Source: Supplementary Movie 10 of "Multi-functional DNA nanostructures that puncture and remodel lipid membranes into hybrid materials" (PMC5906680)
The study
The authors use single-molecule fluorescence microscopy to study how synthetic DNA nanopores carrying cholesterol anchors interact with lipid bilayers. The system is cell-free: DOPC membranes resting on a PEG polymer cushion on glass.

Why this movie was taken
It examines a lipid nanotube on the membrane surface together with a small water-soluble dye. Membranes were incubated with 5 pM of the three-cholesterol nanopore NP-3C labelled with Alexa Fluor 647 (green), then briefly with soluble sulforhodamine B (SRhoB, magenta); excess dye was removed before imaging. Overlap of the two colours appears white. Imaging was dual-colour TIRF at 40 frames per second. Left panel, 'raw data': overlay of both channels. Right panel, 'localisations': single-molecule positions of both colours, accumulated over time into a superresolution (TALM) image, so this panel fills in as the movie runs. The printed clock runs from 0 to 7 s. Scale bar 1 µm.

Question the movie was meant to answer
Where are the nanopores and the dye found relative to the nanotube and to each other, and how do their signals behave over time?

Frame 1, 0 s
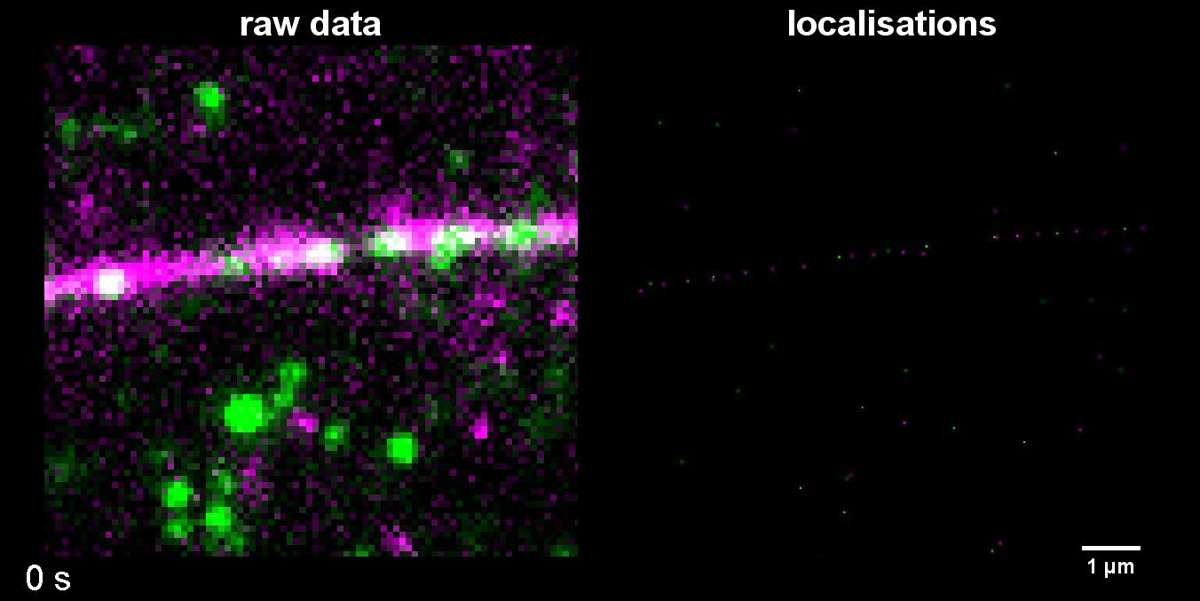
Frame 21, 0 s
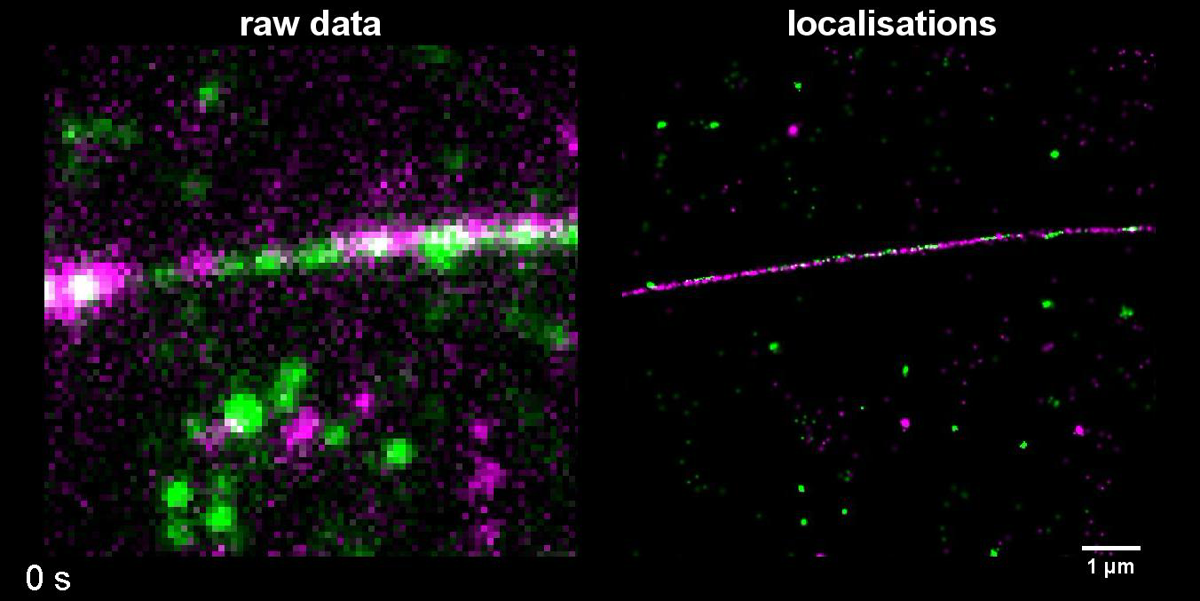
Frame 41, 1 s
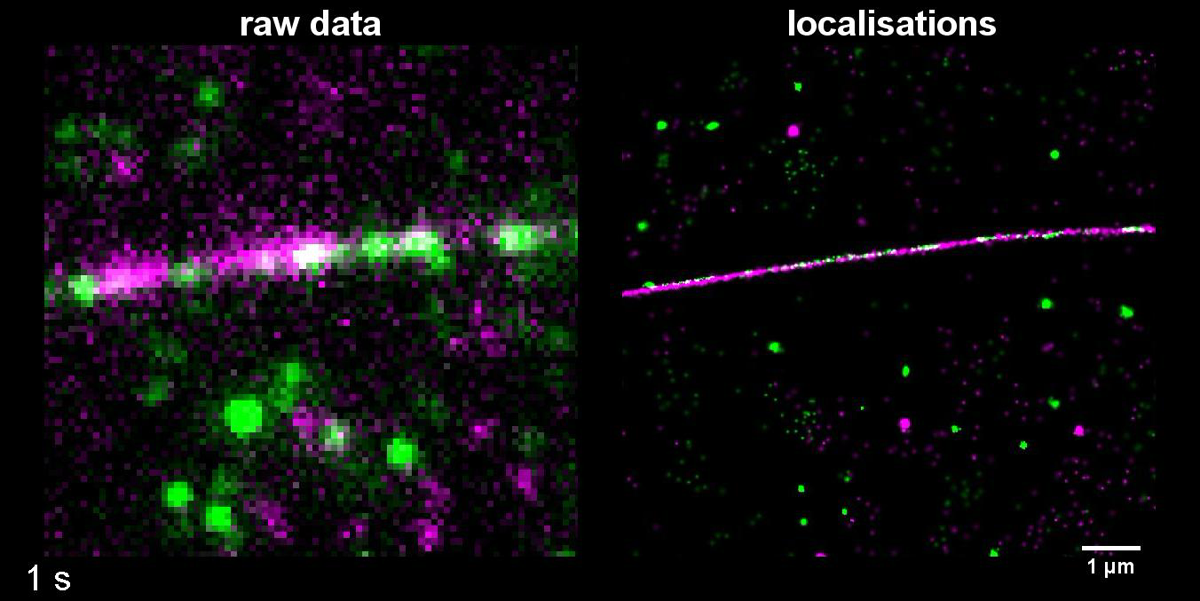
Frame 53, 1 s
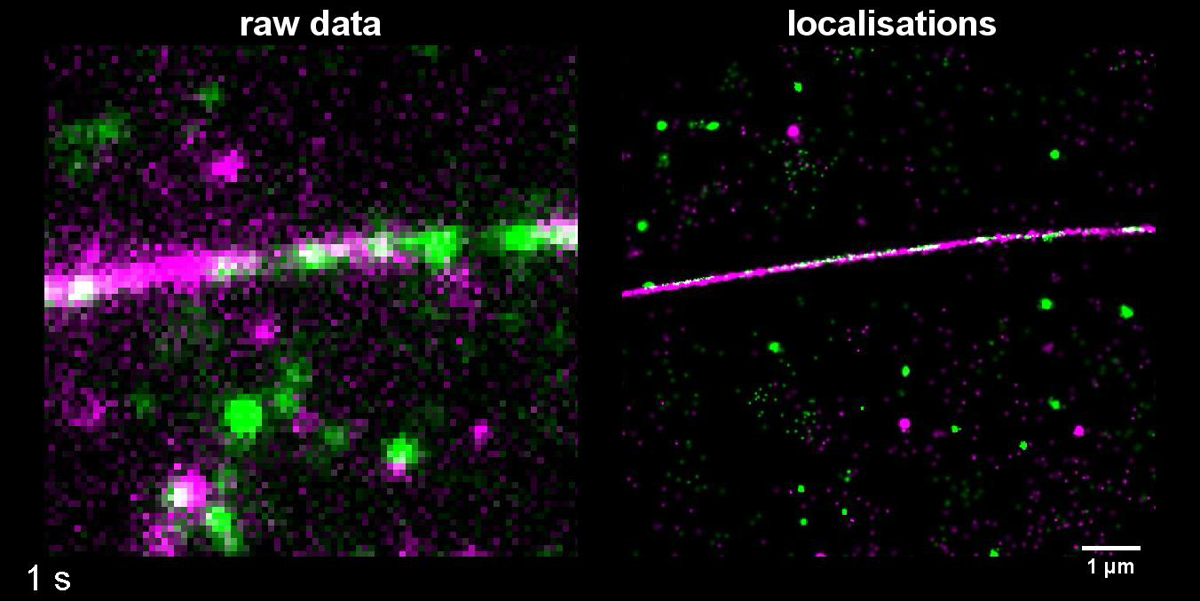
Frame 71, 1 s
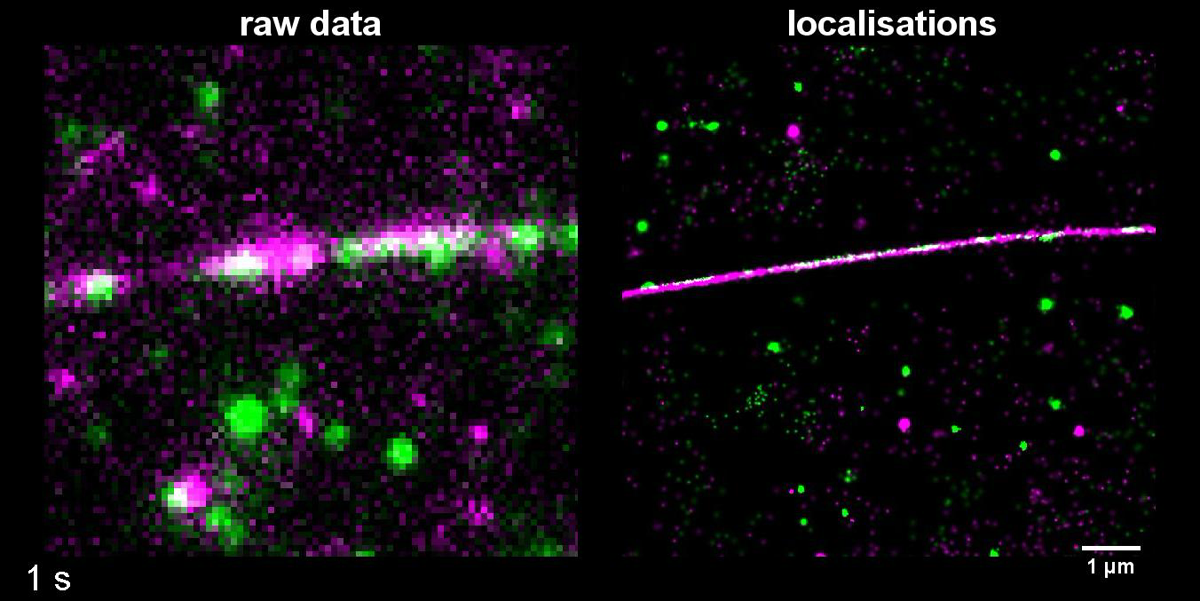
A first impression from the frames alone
Dye-rich and pore-rich halves of one nanotube are complementary. Frames: SRhoB spends more time in one half, while NP-3C is denser in the far half, and this persists although both species move and dye repeatedly visits the far half (for example frames 69-77, 163-197, 240-257, 282). The notes measured about 1.5 times more dye and about half the NP-3C signal or less in the favoured half. Inference: a mobile dye should even out along a uniform tube, so the tube may vary in radius or wall contact, or DNA pores may partly exclude the negatively charged dye from the lumen or wall. A thinner far half would hold less lumen dye per length and could favour curvature-preferring anchors. Uneven TIRF excitation or tube height could affect both channels, but would not easily give opposite trends.

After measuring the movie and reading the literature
Dye and pores favour opposite nanotube halves
In the one lipid nanotube filmed with both colours, the dye was about 1.5 times brighter in the left half and the DNA pores about twice as bright in the right half, but the dye does not avoid pores from moment to moment, and one tube cannot show whether the opposition is more than coincidence.

The question is whether a small dye and DNA pores sort into opposite halves of a lipid nanotube, and whether one causes the other. Only one tube was filmed with dye, so cause and generality are untested, and with no lipid channel the tube's own shape is unknown.

In that tube the contrast is present in the raw panel. Dye is 1.53 times brighter on the left; pores are 0.50 times as bright there, with the same sign in all five 60-frame blocks. Dye favours the left in 14 of 15 twenty-frame blocks. Flat off-tube background and low crosstalk argue against illumination or colour leakage.

"Complementary" is only partly right. The two time-averaged profiles run opposite (r = -0.76), but for such smooth profiles that is borderline (P 0.04-0.09). The first micrometre is rich in both. At the same place and time the two are unrelated (r = -0.02), and over six blocks dye at 1-4 um does not follow pore loss there (r = +0.08). Pore spot counts differ less than brightness (0.74), and the localisation panel scarcely shows the split, though it saturates.

The pore half needs no special cause. About six spots are visible per frame, some parked, others moving at about 1 um2/s. So few, slow particles are uneven by 1.5-fold or more in 37-60% of simulated runs. In Movie 11 the favoured half swaps.

The dye half is less easily dismissed. With 15 molecules in view, which best matches the fluctuations, 0 of 150 uniform-tube simulations reached 1.5, although the largest was 1.47; with 5 molecules 12 of 150 did. The profile is a plateau, a drop at 4.3-5 um and a lower level. Something fixed in position is likely, but it is not identified. Dye need not even out as the first reader assumed: the signal forgets itself within about 0.3 s yet does not fade, as if lost and replaced. Local supply, tube height, a doubled tube or a wider stretch would all serve. The drop does coincide with the rise in pore signal, which keeps a shared tube feature alive at about 25%. One lipid-stained tube in Movie 8 is even.

The paper shows this tube in Fig. 6c, magenta to the left, but analyses only across it; Supplementary Figs 8-12 add nothing on this point. My judgement: a real unevenness in one tube, no sign that pores repel dye, and no proof that the two patterns are linked.

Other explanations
1. One fixed change along the tube (radius, doubled tube, contact) setting both colours: about 25%. For: step-like dye profile lasting 7.5 s, axial r = -0.76, slightly wider dye profile on the left (34 v 30-32 px; clipping could do this). Against: NP width equal (24-26 px); first um rich in both; one other tube has even lipid signal. Not directly testable.
2. Pores exclude or block dye: about 5%. Against: no same-time anticorrelation, block r = +0.08, no dye dips at persistent NP bands near 5.6, 6.6 and 8.0 um. For: axial r.
3. Optical or display cause of the dye part (tube height in TIRF, clipping, illumination): about 10%. Flat off-tube background and spot brightness and low crosstalk argue against illumination; height is untested. The nearly even localisation panel is in its favour.
4. Energy transfer to AF647: <1%; pores too sparse, no local r.

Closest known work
Nearest opened: PMC5906680 (source): same tube and colours, cross-tube overlap only. Left as new: the opposite axial bias in this single tube. PMC6742417 (opened, abstract and first results): in ER tubules luminal marker blobs segregate from the tubule-shaping protein RTN4a; same kind of luminal/membrane separation along a tubule, but in cells, at finer scale, with perturbations and many tubules. PMC4956757 (opened, passages): tubes of one vesicle share tension and have similar diameters, weak evidence against a radius step. Seen as search entries only: PMC6586900, PMC5364398, PMC5036142, PMC6314542. Eight searches found no axial dye/DNA-pore study; coverage is limited to open-access titles and abstracts.

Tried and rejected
Illumination gradient, crosstalk, net dye bleaching, repeated frames: no support. NP as a plug: no clear barrier at 4.5 um in dye fluctuation correlations; shallow dips near 5 and 1 um, and the one near 1 um deepened after the NP there moved. Dye diffusion constant from Fourier modes: no reliable number. Localisation counting: contaminated, used only as a caution. First Movie 11 analysis ran out of memory and was redone. Earlier statement that simulations never passed 1.34 is withdrawn: the larger set reached 1.47 at 15 molecules.

